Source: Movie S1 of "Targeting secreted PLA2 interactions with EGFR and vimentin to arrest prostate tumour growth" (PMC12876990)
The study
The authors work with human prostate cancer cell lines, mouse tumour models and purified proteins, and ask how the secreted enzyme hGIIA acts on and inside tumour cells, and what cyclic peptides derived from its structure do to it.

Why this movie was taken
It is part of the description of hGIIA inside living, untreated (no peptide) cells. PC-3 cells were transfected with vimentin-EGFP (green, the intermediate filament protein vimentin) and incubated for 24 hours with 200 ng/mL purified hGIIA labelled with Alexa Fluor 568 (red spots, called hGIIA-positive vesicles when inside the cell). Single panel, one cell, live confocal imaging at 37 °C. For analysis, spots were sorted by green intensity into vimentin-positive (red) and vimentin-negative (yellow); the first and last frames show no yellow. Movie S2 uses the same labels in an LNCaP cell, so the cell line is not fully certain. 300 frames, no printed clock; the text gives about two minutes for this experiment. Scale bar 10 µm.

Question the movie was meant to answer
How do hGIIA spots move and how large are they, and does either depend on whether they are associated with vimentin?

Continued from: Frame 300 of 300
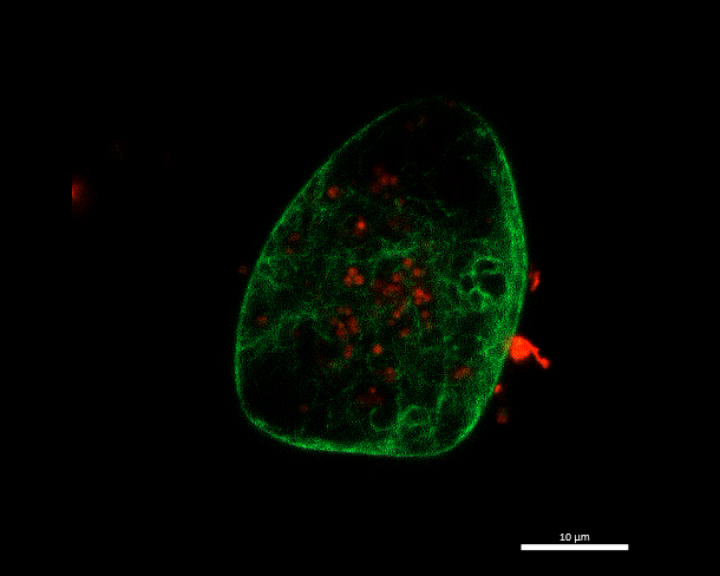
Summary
The PC-3 cell keeps internalized hGIIA in small, separate compartments moving within a vimentin scaffold. Times assume about two minutes in total. Endocytic origin and microtubule transport are inferred; neither is labelled.

From 0 to 20 s (frames 1–51), most central compartments jostle locally, while some in the vimentin-poor end appear to step about 2 µm within a second or two, then pause. From roughly 20 to 35 s (frames 51–87), one compartment creeps through the mesh at about 0.3 µm/s and joins neighbours beside the central strand. A group stays there until the end, with some changes in membership. From about 45 to 92 s (frames 112–230), clusters gather, overlap and separate, favouring crowding over fusion, and one compartment joins another inside a vimentin loop (frames 156–163). By 120 s (frame 300), compartments remain distinct and mainly central, without obvious net transport.

The vimentin-rich flank holds its position while inner strands and rings flex or tilt through focus. This suggests a persistent scaffold with a mobile interior.

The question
For speed, this cell gives a modest yes. Across 429 tracked segments, compartments on the sparsest third of vimentin signal move a median 0.49 µm in five frames (about 2 s), against 0.30 µm on the densest third; a stationary clump outside shifts only 0.05 µm. The link is weak (rank correlation about −0.3). It holds in both halves of the movie and outside the vimentin-poor upper region, but is not detected among the brightest compartments, which are few. Slow motion and clustering also occur where vimentin is sparse, and one compartment crosses the mesh. For size it shows no difference: isolated spots measure about 0.7 µm across in both, close to what blur allows. Other work reports lower speed and smaller size for vimentin-bound vesicles (PMC13222947). Here, overlap in one optical section does not prove binding, the authors' sorting is not displayed, and crowding or location could also slow spots, so neither the cause nor the size effect is settled by this cell.

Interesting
1. Vimentin rings rounded spaces lacking hGIIA signal, beside the flank bundle and near the lower edge (frames 1, 51, 300). They could be vacuoles or lipid droplets, which vimentin cages in fat-forming cells (PMC3938729); PC-3 cells store much neutral lipid (PMC13222947). The rings are clear; the contents are unknown. Neutral-lipid, endosomal and fluid-phase dyes would distinguish them.

2. Neighbouring compartments differ in mobility: around frames 172–200, two beside the central strand stay within about 0.5 µm while another creeps nearly 2 µm. They may differ in tethers or motor engagement. I am moderately sure of the difference, not its cause. Three-dimensional tracking with microtubule and lysosome markers, nocodazole and vimentin knockout would test this.

3. An hGIIA clump stays outside the bundled flank throughout, without visible uptake. It could be aggregated protein or enzyme bound to membrane remnants or surface proteoglycans. Its persistence is clear; attachment is probable. Membrane dye, heparinase and a labelled control protein would help separate these.

